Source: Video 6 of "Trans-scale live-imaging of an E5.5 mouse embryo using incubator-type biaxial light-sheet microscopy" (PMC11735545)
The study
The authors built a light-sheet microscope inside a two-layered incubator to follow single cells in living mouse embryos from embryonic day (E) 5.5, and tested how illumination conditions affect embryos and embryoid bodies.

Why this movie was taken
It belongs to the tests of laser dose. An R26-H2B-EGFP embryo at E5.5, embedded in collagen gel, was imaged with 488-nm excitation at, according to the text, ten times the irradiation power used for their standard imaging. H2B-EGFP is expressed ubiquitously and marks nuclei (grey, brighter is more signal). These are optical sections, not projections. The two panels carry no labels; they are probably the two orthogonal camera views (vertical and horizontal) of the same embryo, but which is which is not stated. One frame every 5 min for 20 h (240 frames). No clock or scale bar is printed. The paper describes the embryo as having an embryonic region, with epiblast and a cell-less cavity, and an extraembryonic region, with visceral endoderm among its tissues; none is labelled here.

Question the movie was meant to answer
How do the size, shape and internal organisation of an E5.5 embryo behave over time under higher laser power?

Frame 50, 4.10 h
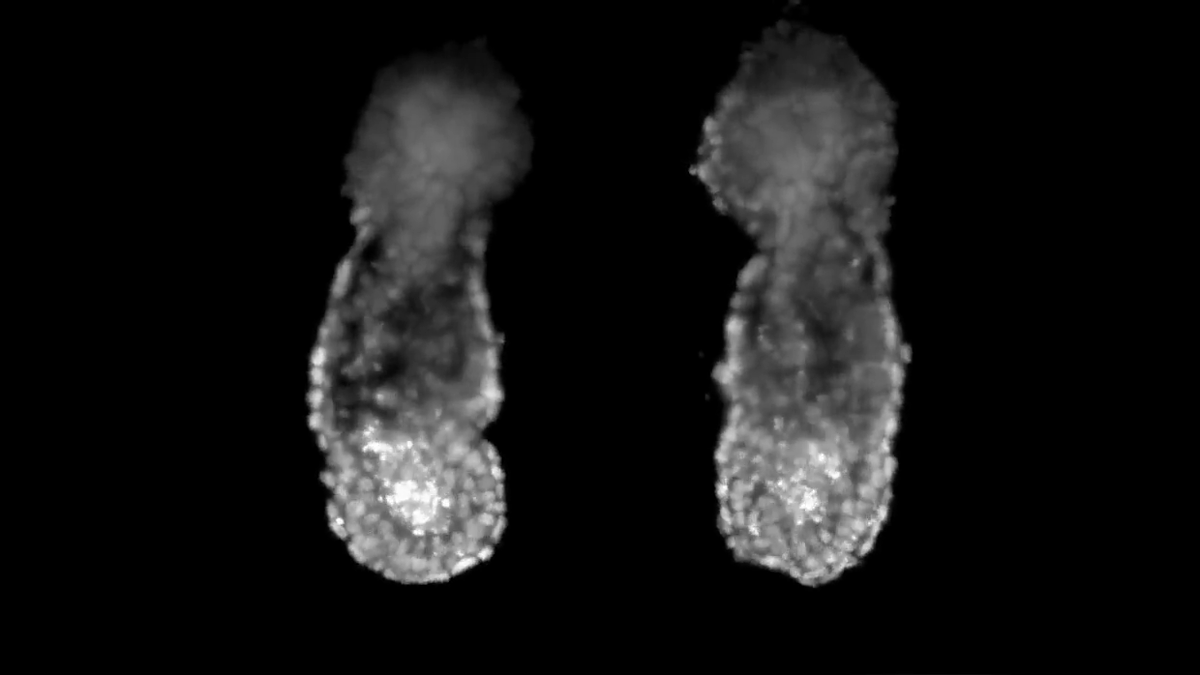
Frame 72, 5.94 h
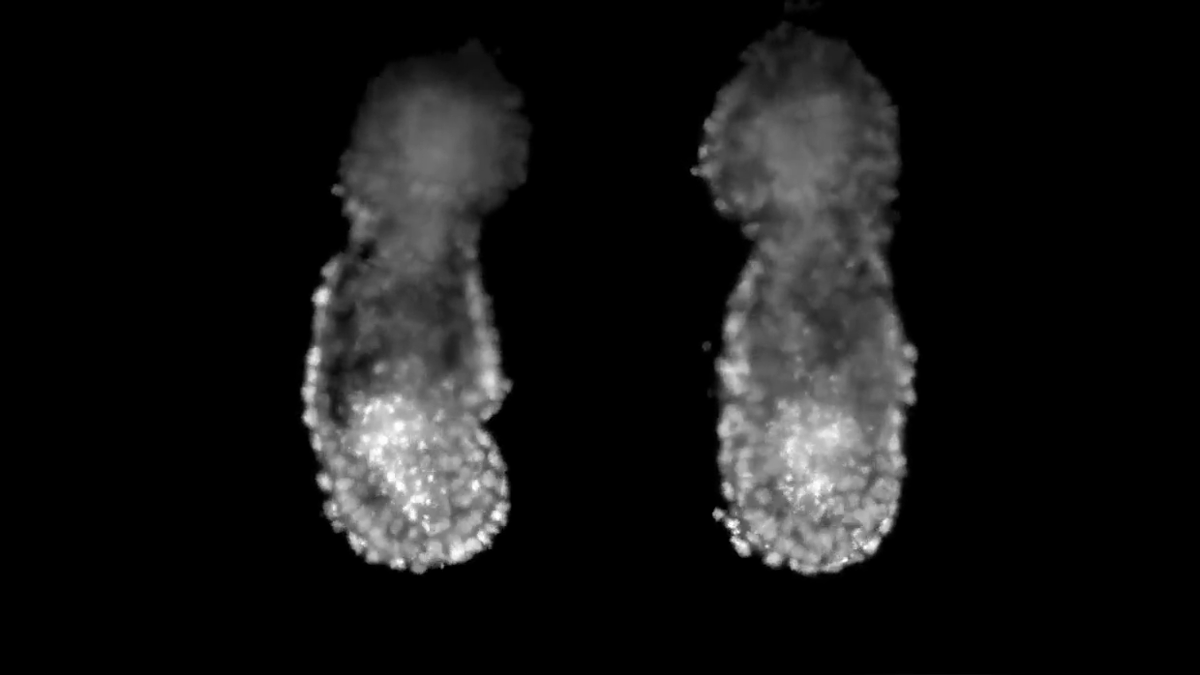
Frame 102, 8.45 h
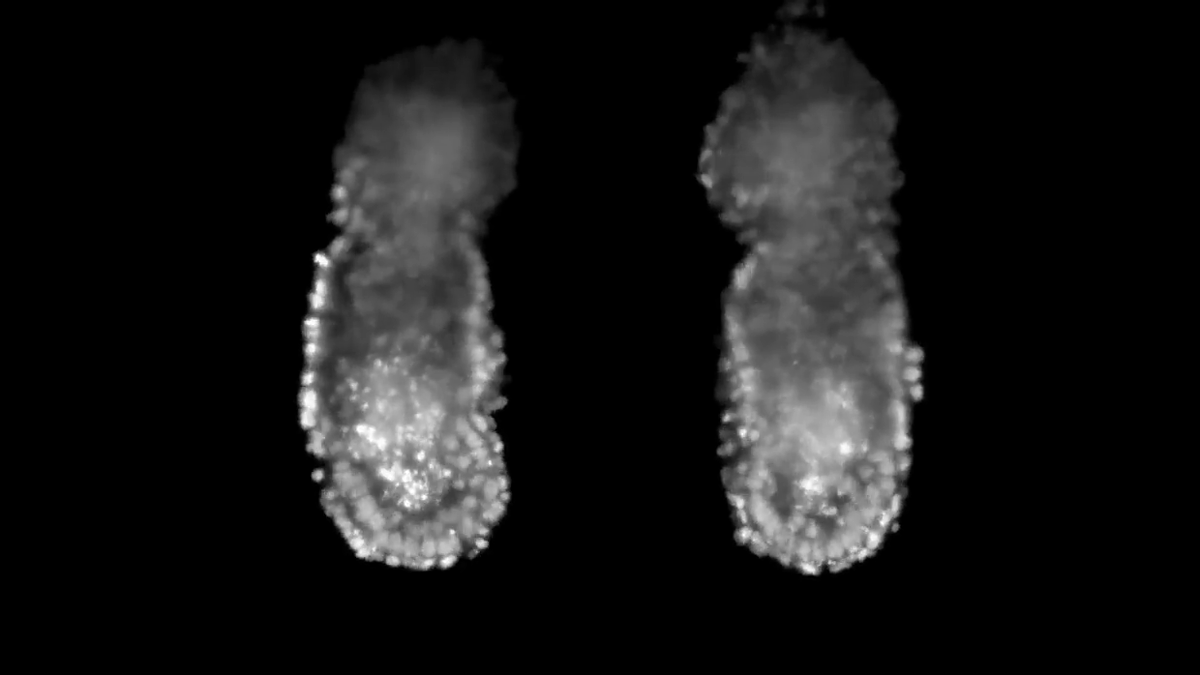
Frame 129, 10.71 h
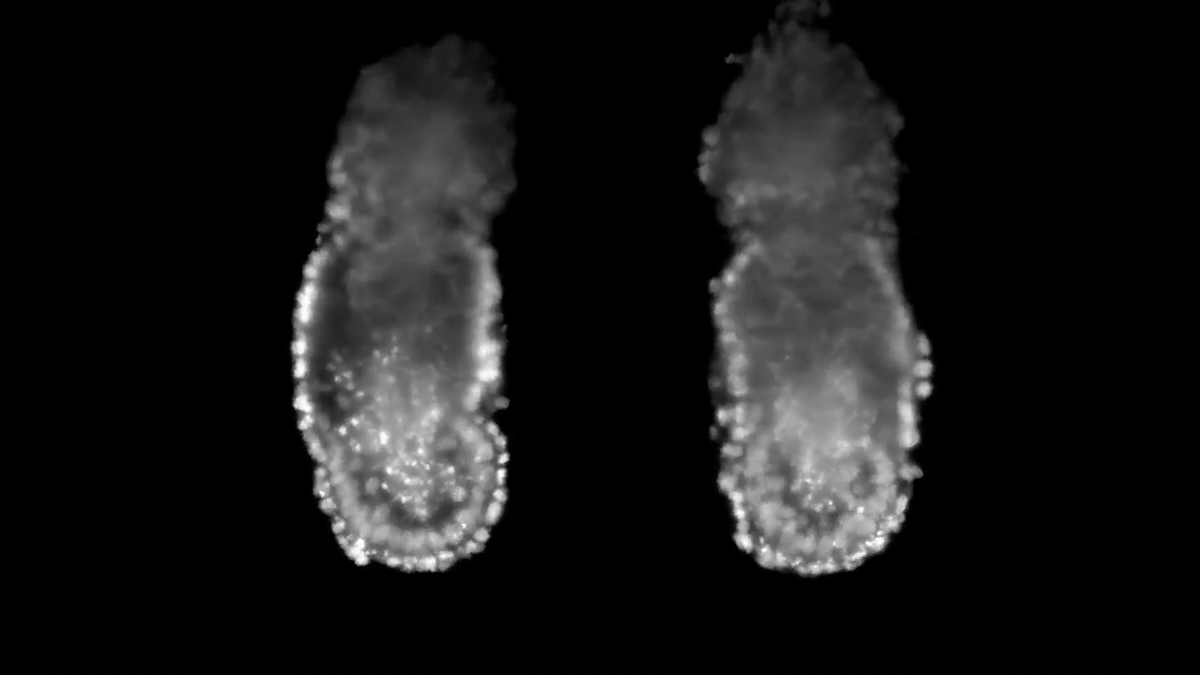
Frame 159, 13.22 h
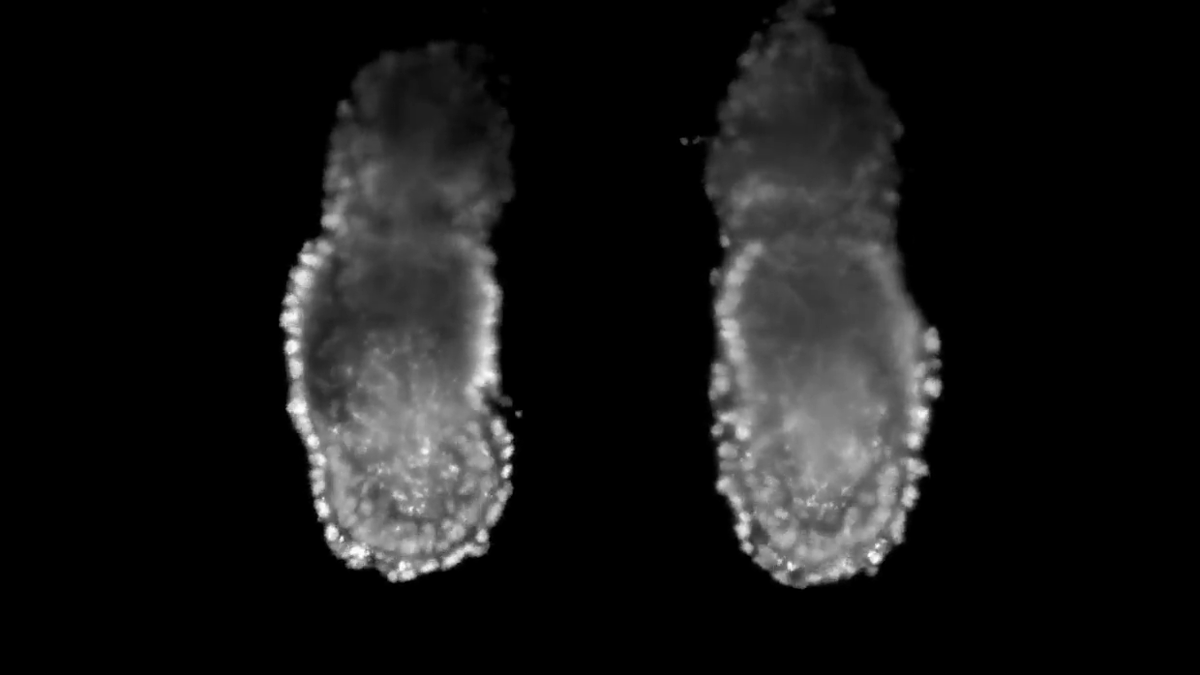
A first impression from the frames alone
Surviving epiblast rebuilds a curved epithelium around its own dead cells. Seen: the orderly cup at 0 h is lost by about 1.7 h, and bright fragments fill its centre by 4.1 h. A dark space separates the distal wall from the debris from about 6.8 h. By 8.5-12 h a smooth curved row of nuclei surrounds that debris, clearly in one view and more roughly in the other. The rebuilt wall looks thinner and closer to one nucleus deep than the original pseudostratified wall. Inference: survivors repolarised and re-formed an epithelium in a few hours while high-power imaging continued, and did so before clearing the debris. Basement membrane is known to cue the first epiblast polarisation, so a retained membrane could template this second one. The background describes neither collapse nor repair. Section shift could exaggerate both, but it does not easily explain the fragments in two views.

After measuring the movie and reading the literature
Mouse epiblast wall re-orders around dead-cell debris
In one laser-damaged early mouse embryo, the inner cup of cells became disordered and filled with bright fragments within about four hours, and by roughly 7 to 11 hours a curved row of nuclei was again visible around fragments that were still there.

This is one embryo, one event, two orthogonal sections, nuclei only. The decisive tests (full volumes, tracked nuclei, polarity and laminin markers, a second damaged embryo, the laser record after 5 h) cannot be run on the movies.

At the start the epiblast is an intact cup around a clear cavity. Fragments appear within an hour and fill the cavity by 3-4 h in both views. Central signal relative to epiblast rises from about 0.16 to 1.3-1.4, and contrast of the cleft inside the wall falls from nearly 1 to 0.33.

A return is seen. Mean cleft contrast rises from 0.35 to 0.55 (left) and 0.37 to 0.47 (right), half-way at 6.3 and 6.7 h, correlated at 0.81. In frames 102-146 the left view shows a smooth row, often one nucleus deep, with fragments still inside. The right is rougher and later: its distal sector was unrecovered at 9-10 h (0.35) and reached 0.47 only at 11-12 h, so 5 of 6 sector groups had returned at 9-10 h.

Several measurements cut against a dramatic rebuild. Columnar nuclei persisted at the left distal base in frames 14-58, and a cleft remained in 0.83-0.88 of sectors at the low point. A first layer-order index did not show a clean loss and recovery. 'Thinner' is not secure, and debris in the right section had fallen by two thirds at 7 h, so 'before clearing' rests on the left section and the projections. The order degrades after 15 h.

Section drift is a serious rival: in control V4 one view falls from 0.67 to 0.23 and returns to 0.46 without injury. There the orthogonal view kept its cavity; here both change together and fragments are new. The width check was too insensitive to add much.

My reading is partial disorder followed by re-ordering of survivors, aided by epithelium never wholly lost and by retreat of the debris. That the laser caused it, that basement membrane templated it, and that cells repolarised are untested; the fate of illumination after 5 h is ambiguous.

The paper reports arrest and debris, and Fig 4C stops at 5 h. The nearest opened work is basement-membrane-cued first epiblast polarisation (PMC3991392). What is left as new is a possible re-use of that ordering after damage, in one embryo: a new case of a known kind.

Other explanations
1. Section moved off and back onto the lumen (20%). For: this happens in V4, where one view falls 0.67 to 0.23 and returns to 0.46, as large as the V6 return; frame 91 has a relative jump. Against: V4's orthogonal view keeps its cavity (0.79 at frame 20), while V6's two views change together and new fragments appear. Section/projection width stays 0.92-0.98, but that test moved only 0.97 to 0.94 in V4, so it counts for little.
2. The epithelium persisted; shed cells filled the lumen and a cleft later reopened (40%, overlaps the best explanation). For: persistent distal columnar patch, cleft still in 0.83-0.88 of sectors at the low point, retreating debris front. Against: multi-layered jumbles laterally and in the right view at frames 30-60.
3. Debris glare or display autoscaling exaggerates the dip (15%). For: the contrast ratio is sensitive to central blur. Against: single nuclei are sharply resolved and disordered then; left debris is still 1075 px at 8 h with contrast returned.
4. Illumination eased at about 5 h (20%; would explain timing, not remove the event). For: Fig 4C legend says high power 'every 5 min for 5 h'. Against: V5 background falls smoothly with no step at 5 h, but its noise measure rises at 6 h (0.31-0.33 to 1.24); video compression or scaling could do this, so the test is not decisive.

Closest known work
PMC11735545 (source, opened): same embryo; reports debris and arrest. Left as new: the later return of a layered wall.
NEAREST: PMC3991392, Bedzhov & Zernicka-Goetz 2014 (opened passages). Basement-membrane cues turn the amorphous epiblast into a polarised rosette and lumen; it also recounts the embryoid-body model in which core cells die and membrane-contacting cells form an epithelium. Same tissue and end geometry; differs in being first, undamaged polarisation. Left as new: the possible re-use of this ordering after damage at E5.5, in one embryo.
PMC13046470, Nat Phys 2026 (opened passages): epiblast cells align perpendicular to the laminin/integrin-beta1 VE boundary. Offers a mechanism; the passages returned show no re-formation after injury.
PMC4409078 (abstract only): review of cell death and early morphogenesis.
PMC3704669 (abstract only): undamaged E6-6.5 light-sheet imaging.
From memory, not retrieved and only a lead: compensatory regrowth after mitomycin C and death of irradiated epiblast.

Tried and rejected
Layer-order index: ran against a simple loss-and-recovery; I judged it dominated by the bright debris edge and replaced it with sector-wise cleft contrast, a choice made after seeing the result. Section/projection width ratio: insensitive in V4. Half-maximum wall thickness: too noisy for 'thinner'. V5 as a repeat: same embryo. V5 background as a laser-power record: indecisive. Eight literature searches gave no report of epiblast wall re-formation after acute injury; weak evidence of absence.

